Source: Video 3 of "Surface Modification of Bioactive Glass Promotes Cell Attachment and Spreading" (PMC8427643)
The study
The authors culture mouse embryonic fibroblasts (MEFs) on a silicate-based (S53P4) or a phosphate-based (Sr50) bioactive glass. Each glass is left untreated, washed in basic buffer and silanized (WBS), or treated this way and then coated with fibronectin (WBS-Fn). They compare cell adhesion, movement, division and shape, with borosilicate coverslips as controls.

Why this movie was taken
It is one of six movies, one per glass and treatment. The label in the frames reads S53P4-WBS-Fn: polished silicate glass, base-washed, silanized and incubated with 10 µg/mL fibronectin for 1 h. Cells in serum-containing medium were allowed to attach for 2 h before imaging. Single greyscale panel without fluorescent markers, EVOS FL Auto microscope, 20× objective. Imaging is stated to last 12 h; the file has 35 frames, the frame interval is not stated and no clock is printed. Scale bar 50 µm.

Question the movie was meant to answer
How do fibroblasts attach, change shape, move and divide on this glass surface over the imaging period?

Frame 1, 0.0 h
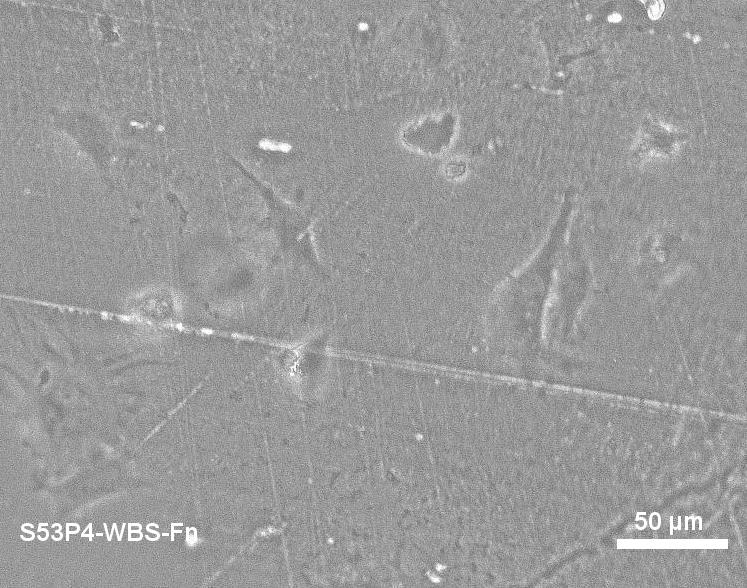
Mouse embryonic fibroblasts are gripping a bioactive silicate glass through the protein layer on its surface. Fibronectin, which the silane layer is meant to help retain, offers binding sites to the cells' integrins. In fibroblasts generally, bound integrins cluster into adhesions linked to actin: branched actin pushes the edge forward, while myosin pulls on the adhesions to spread the cell and release its rear. S53P4 also exchanges sodium and calcium with fluid and raises local pH (PMC6694093), so the cells must hold on to a chemically changing surface. Vitronectin and fibronectin from serum could contribute to attachment too. The movie tests whether this surface supports spreading, migration and division.

After about two hours of attachment, the population is at mixed stages. Several fibroblasts have already polarized, including the tapered cells right of centre and a thin spindle cell on the left. Beside that spindle lies a very flat, faint disc, with a darker body at its edge rather than its middle; that body may be the cell's nucleus or the thicker part of a second, overlapping cell. Others remain compact with bright halos, meaning thicker, less spread bodies. Two cells lie against the long polishing scratch, but one frame cannot show whether it guides them. Nor can it reveal movement, or whether the compact cells are spreading late, retracting, or preparing to divide.

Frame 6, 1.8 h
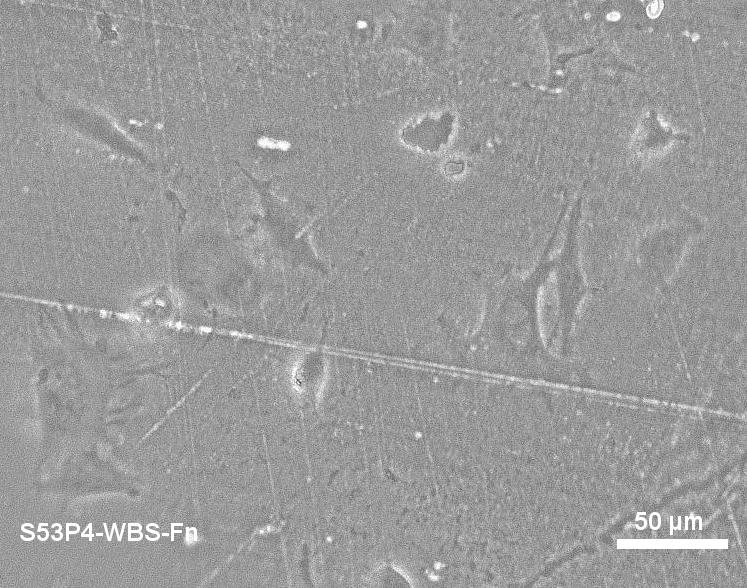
The fibroblasts are remodelling their attachments cell by cell, with some spreading while others narrow or round up. Right of the tapered pair, a compact cell flattens into a thin, angular sheet and loses its bright centre, so this one was spreading late. At upper left, a broad, faint cell draws into a dense spindle, probably as myosin contracts its sides while adhesions hold its ends. The spindle cell left of centre does the reverse, broadening and sending out side protrusions.

The cell beside the long scratch lengthens, rounds up brightly at 1.4 h, then elongates again by 1.8 h without dividing. That suggests transient adhesion release and re-gripping rather than completed mitosis. Its axis runs across the scratch, which argues against guidance along it.

The ragged compact body at upper centre and its small round neighbour barely change; they may be poorly adherent or dead cells, or not cells at all. A rounded cell appears at the bottom edge, but no division is visible.

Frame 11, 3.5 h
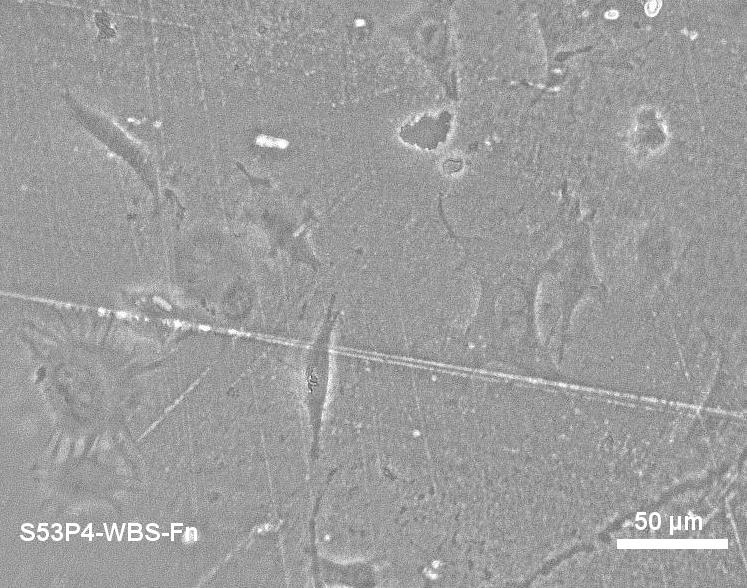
The fibroblasts keep cycling between gripping and letting go, and myosin pull now shows more clearly. The cell across the long scratch lengthens by 2.5 h, shortens at 2.8 h, then stretches to a spindle roughly 75 µm long. Its grip is therefore renewed repeatedly, and no division followed its earlier rounding.

From 2.8 h the very flat cell at lower left shows radial ridges between its granular centre and a thin lower lobe. These are probably retraction fibres or membrane folds strung between held adhesions and a contracting body, though radial actin bundles could look similar. The lobe keeps its own outline, so it may be a neighbouring cell from which the ridged cell is pulling away.

The upper-left spindle broadens, narrows again, and ends with both tips shifted toward the lower right, so it is migrating along its axis. The left cell of the tapered pair thins until its edge fades and its oval nucleus shows, as expected of a cell still spreading. The rounded cell at the bottom edge flattens. Near the top, a cell extends a pointed process toward the unchanging ragged body. The compact cell at upper right instead loses its small protrusions, so spreading is not uniform.

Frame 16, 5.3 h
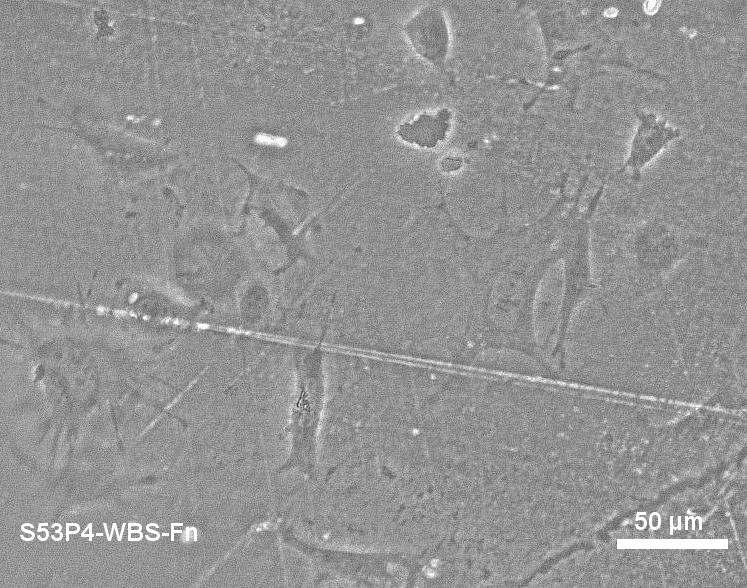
The fibroblasts are gripping more widely on balance, although one cell contracts. The compact cell at upper right, which had lost its protrusions, builds pointed corners from 4.2 h and becomes a triangle, so its poor spreading was temporary. The left-hand cell that has sat compact against the long scratch also flattens between 3.9 and 4.9 h, exposing a granular, nucleus-like centre. The upper-left spindle shortens, then flattens until it is barely visible, and the cell at the bottom edge extends into a broad sheet.

The cell crossing the scratch now moves through it. Its lower end widens into a blunt front and its granular centre shifts about 10 µm downward, while a narrow tail remains across the scratch. Probably actin protrudes at that front as myosin draws the body after it.

The ridged cell's folds give way to slender radial fibres, perhaps retraction fibres or new filopodia. The lobe below it now lies clearly apart and begins its own process, which favours a separate cell. Near the top, a cell withdraws its pointed process and becomes compact between 4.9 and 5.3 h: retraction, or possibly early mitotic rounding. No division is visible yet.

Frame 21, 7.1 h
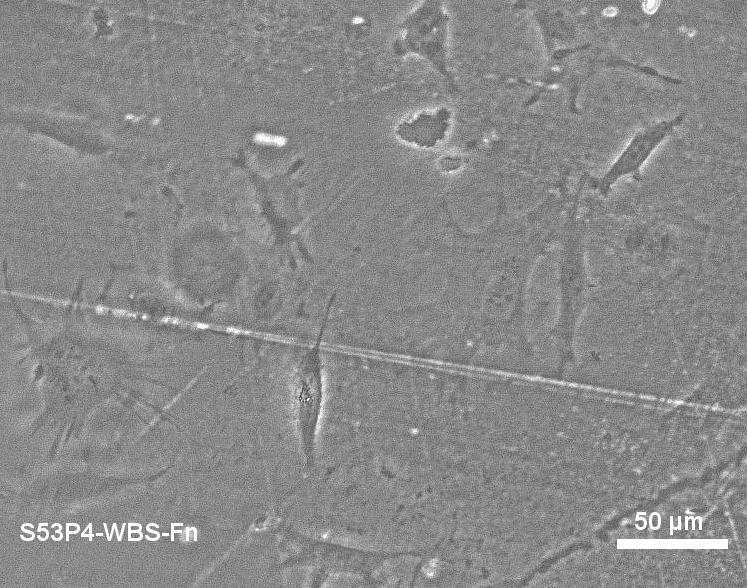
One fibroblast now divides while others turn spread shapes into polarized ones. The compact cell near the top rounds into a smooth ovoid with a single dark central band at 5.6 h, probably chromosomes gathered at a metaphase plate. By 6.0 h two dark zones lie about 13 µm apart, and by 6.4 h a bright cleft separates two bodies, one partly beyond the field's edge. Both flatten and extend processes by 7.1 h. In other cells mitotic entry dismantles focal adhesions so the cell can round (PMC9106588); here the cell releases, cleaves and grips again within roughly two hours. Chromosomes are unlabelled, so the stages are inferred from shape.

The triangular cell at upper right stretches from 6.0 h into a spindle about 50 µm long, probably as adhesions at two opposite corners strengthen while myosin draws in the third. The upper-left cell extends a long process toward the left edge by 6.4 h, then its body follows by roughly 25 µm, reversing its earlier drift. The scratch-crossing cell stalls: its blunt front collapses and it narrows to a spindle, its granular centre hardly displaced. Some of the ridged cell's fibres newly cross the scratch, suggesting active filopodia as well as retraction fibres.

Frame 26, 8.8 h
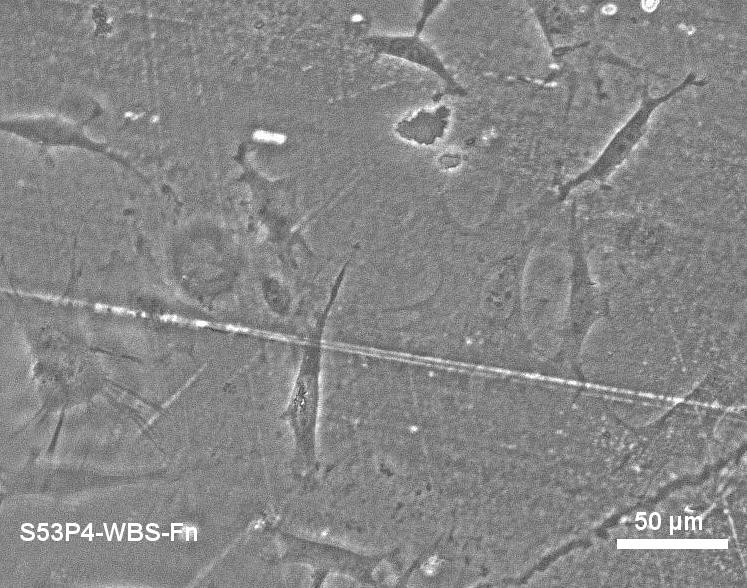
The fibroblasts are stretching between distant anchor points while their bodies stay largely in place, so adhesion and tension now dominate over migration. The upper-right spindle lengthens from about 50 to 85 µm, mostly after 7.8 h. It extends at both ends and forks at its far end, so neither end has become a dominant front.

Near the top, the cleft between the daughter cells is lost to view by 7.8 h as they spread against each other. The lower one then draws out a left and a right arm with inward-curved edges, while the broad link toward its sister, now mostly beyond the field, narrows to a thread by 8.8 h. Two daughters pulling apart would stretch the bridge between them like this, although overlapping tails would look similar.

The scratch-crossing cell pushes its upper process roughly 20 µm further and thickens it across the scratch, with its granular centre almost fixed. I called this process a tail, but it is protruding again, so the cell's polarity is not settled.

The upper-left cell becomes denser, keeps its hold toward the left edge, extends a thin process back toward the lower right, and by 8.8 h opens a broad side lobe, probably a new lamellipodium. No new division is visible.

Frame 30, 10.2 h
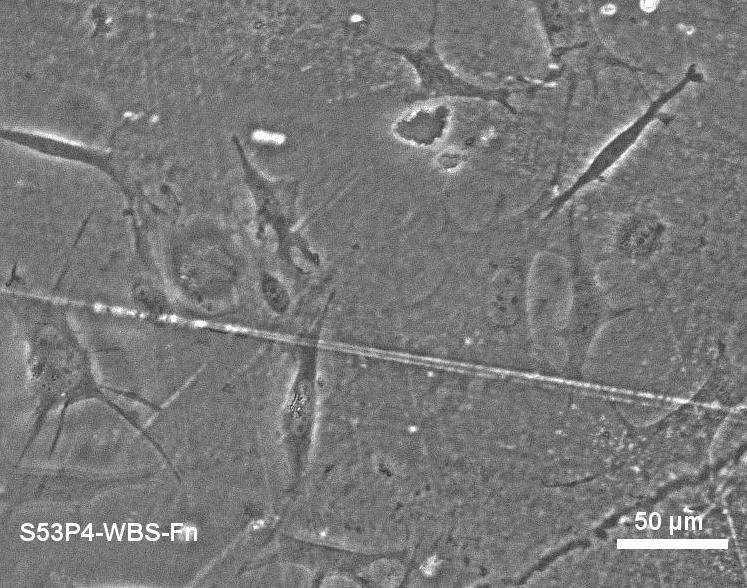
The fibroblasts are testing new footholds, and only protrusions that hold gain lasting shape or movement. The upper-left cell loses its side lobe by 9.2 h, so that lamellipodium was not stabilized. Its thin process grows and curves along the border of the very flat neighbour by 9.5 h, probably steered by contact. Meanwhile the flattened cell beside the scratch raises a process from below, and by 9.9 h the two meet in one strand, so two cells are now touching or overlapping.

At lower left, the ridged cell changes from faint fibres into a star with tapered arms and inward-curved edges. Probably myosin is gathering its thin sheet between the firmest adhesions.

The upper-right spindle narrows and lengthens to about 95 µm, its forked end consolidating into one tip. The scratch-crossing cell withdraws its upper process by over 20 µm by 9.5 h while its granular centre barely moves, so that extension failed to become a front.

The daughter cell near the top shifts roughly 15 µm to the lower right. Its thread toward the sister is gone at 9.5 h, three hours after cleavage, but a finer one shows at 9.9 h, so final separation is not certain. Adherent fibroblasts normally take two to three hours to sever the bridge (PMC5823655). No new division is visible.

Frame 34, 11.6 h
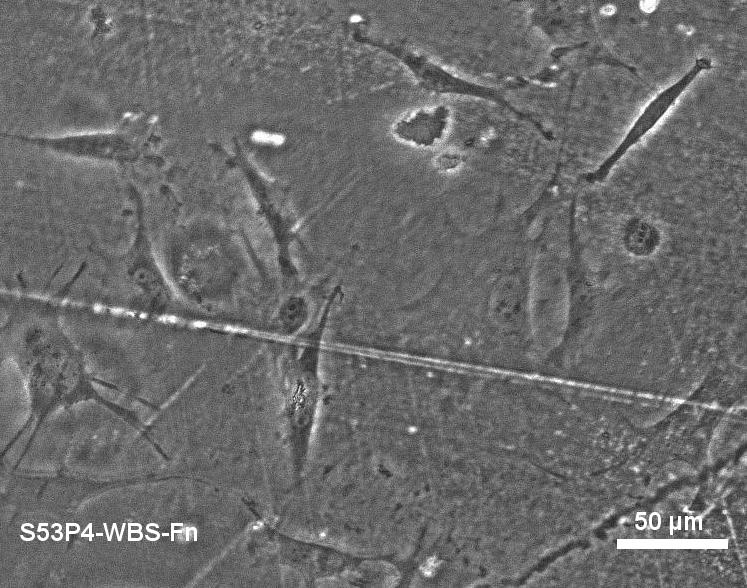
The fibroblasts are repeatedly loading, losing and rebuilding their anchorage. The upper-right spindle keeps its far tip held while its other end recoils between 10.6 and 10.9 h, cutting its length from about 95 to 60 µm; by 11.3 h it stretches back to about 75 µm. Such an abrupt shortening probably means adhesions failed under myosin tension, and new ones formed within tens of minutes.

The daughter cell near the top loses its thread by 10.6 h, extends opposite ends and becomes a spindle nearly 100 µm long. The tapered cell left of centre also narrows.

The upper-left cell slides back from the left edge, thinning its rear to a tail, and by 11.3 h its front is blunt. The strand along the flat neighbour stays behind, joined to the nucleus-like body of the cell that flattened beside the scratch, so the strand belongs to that cell. On the neighbour's other side, a second granular, nucleus-like body moves about 15 µm toward the scratch.

At right, the cell that spread early, next to the tapered pair, draws its ragged granular body into a compact, sharply round shape by 11.3 h, perhaps by retraction or early mitosis. It has not divided.

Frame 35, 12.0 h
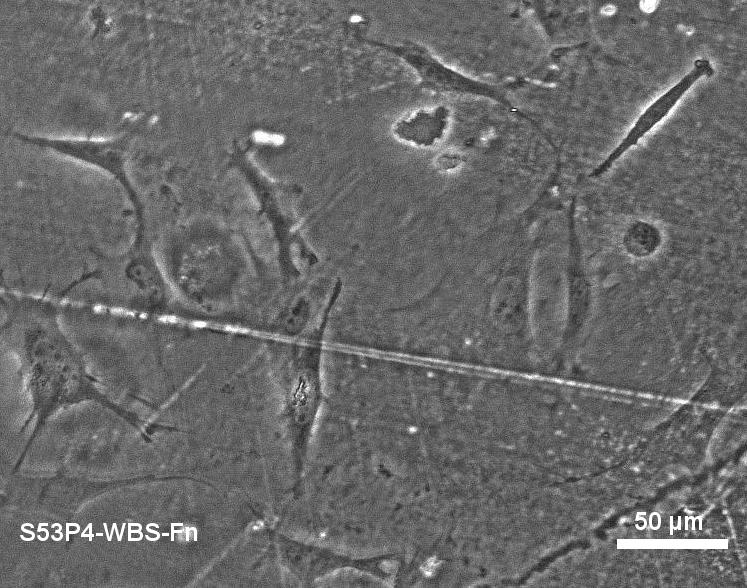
The fibroblasts end the recording still trading one hold for another, and most remain spread or elongated. The upper-left cell reaches toward the lower right again and bends sharply, its body now continuous with the strand along the flat neighbour. The nucleus-like body at the strand's foot, which has risen a little from the scratch toward it, belongs to the scratch-side cell, so two cells have probably renewed contact rather than being one. Their boundary cannot be seen without labels.

The daughter cell near the top draws its thick right arm back by roughly 20 µm, leaving a thin curved thread, probably a retraction fibre on a surviving adhesion. The star-shaped cell reshapes its arm tips into forks, so its edge stays active. The upper-right spindle and the scratch-crossing cell's granular centre hardly move.

The rounded cell at right stays round without dividing, so mitosis remains possible but unproven. In this field the surface supports attachment, repeated shape change, limited migration and one division, in which a rounded cell cleaved and at least the daughter that stayed in view spread and moved on.

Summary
Fibroblasts hold this glass through integrins that probably bind fibronectin, from the coating or from serum. Actin pushes edges outward, myosin pulls on adhesions, and the balance sets each cell's shape and whether it moves. No molecule is labelled, so these parts are inferred from shape. At 0.0 h the population is mixed, with some cells flat or tapered and others compact. By 5.3 h several compact cells have spread, including late ones. Between 5.3 and 6.4 h a cell near the top rounds, shows one dark band and then two, and cleaves; the daughter that stays in view becomes a spindle. From about 6 h the upper-right cell goes from triangle to spindle, reaching roughly 95 µm by 10.2 h. The lower-left cell goes from faint radial ridges (3.5 h) through slender fibres (7.1 h) to a star with tapered arms (10.2 h). Movement is limited: the upper-left cell reverses direction twice, and the scratch-crossing cell shifts about 10 µm near 5 h, then stalls while still changing shape. By 10.6–12.0 h holds fail and re-form, yet most cells stay spread or elongated.

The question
The movie answers in large part for this one field. Attachment and shape change are clear: the 0.0, 3.5, 7.1 and 10.2 h frames show compact cells spreading, then spindles and a star forming, and most cells remain attached at 12.0 h. Movement is answered less well. The upper-left cell travels left by 7.1 h and slides back about 20 µm by 11.3 h, but many protrusions fail to carry the body along, and faint, overlapping cells are hard to track. Division is shown once, at the upper edge of the field; the cell round from 11.3 h is still round at the end. The movie has few cells and no comparison surface, so it cannot say whether fibronectin or silanization caused any of this. In the study's movie of silanized S53P4 without added fibronectin a cell also divides, so the coating is not required for division.

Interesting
The dividing cell's daughters stayed linked by a narrowing strand, lost to view about three hours after cleavage and seen faintly again until 10.2 h. In other fibroblasts traction can break such a bridge (PMC5823655). Cleavage is well supported; that this strand is the bridge is a guess. A midbody marker and a wider field would decide.

The rounded cell at right is the compact cell that flattened by 1.8 h: its granular body stays in the same place throughout. A spread cell has therefore rounded in place, perhaps for mitosis, although detachment or death would look similar. Longer imaging with a DNA reporter and a death dye would decide.

The upper-right spindle recoiled from about 95 to 60 µm within roughly 20 minutes with its far tip held, then re-extended. I am confident of the recoil, less so of its cause: unequal adhesion strength under myosin tension. Tagged paxillin, myosin inhibition and traction measurements on compliant fibronectin-coated substrates could test this.

The fine surface grain fades as nuclei and granules become clearer, but the image dims and coarse contrast rises late in the fibronectin-coated phosphate-glass movie too. Illumination or focus drift is therefore a likelier cause than a gel layer forming on this glass.

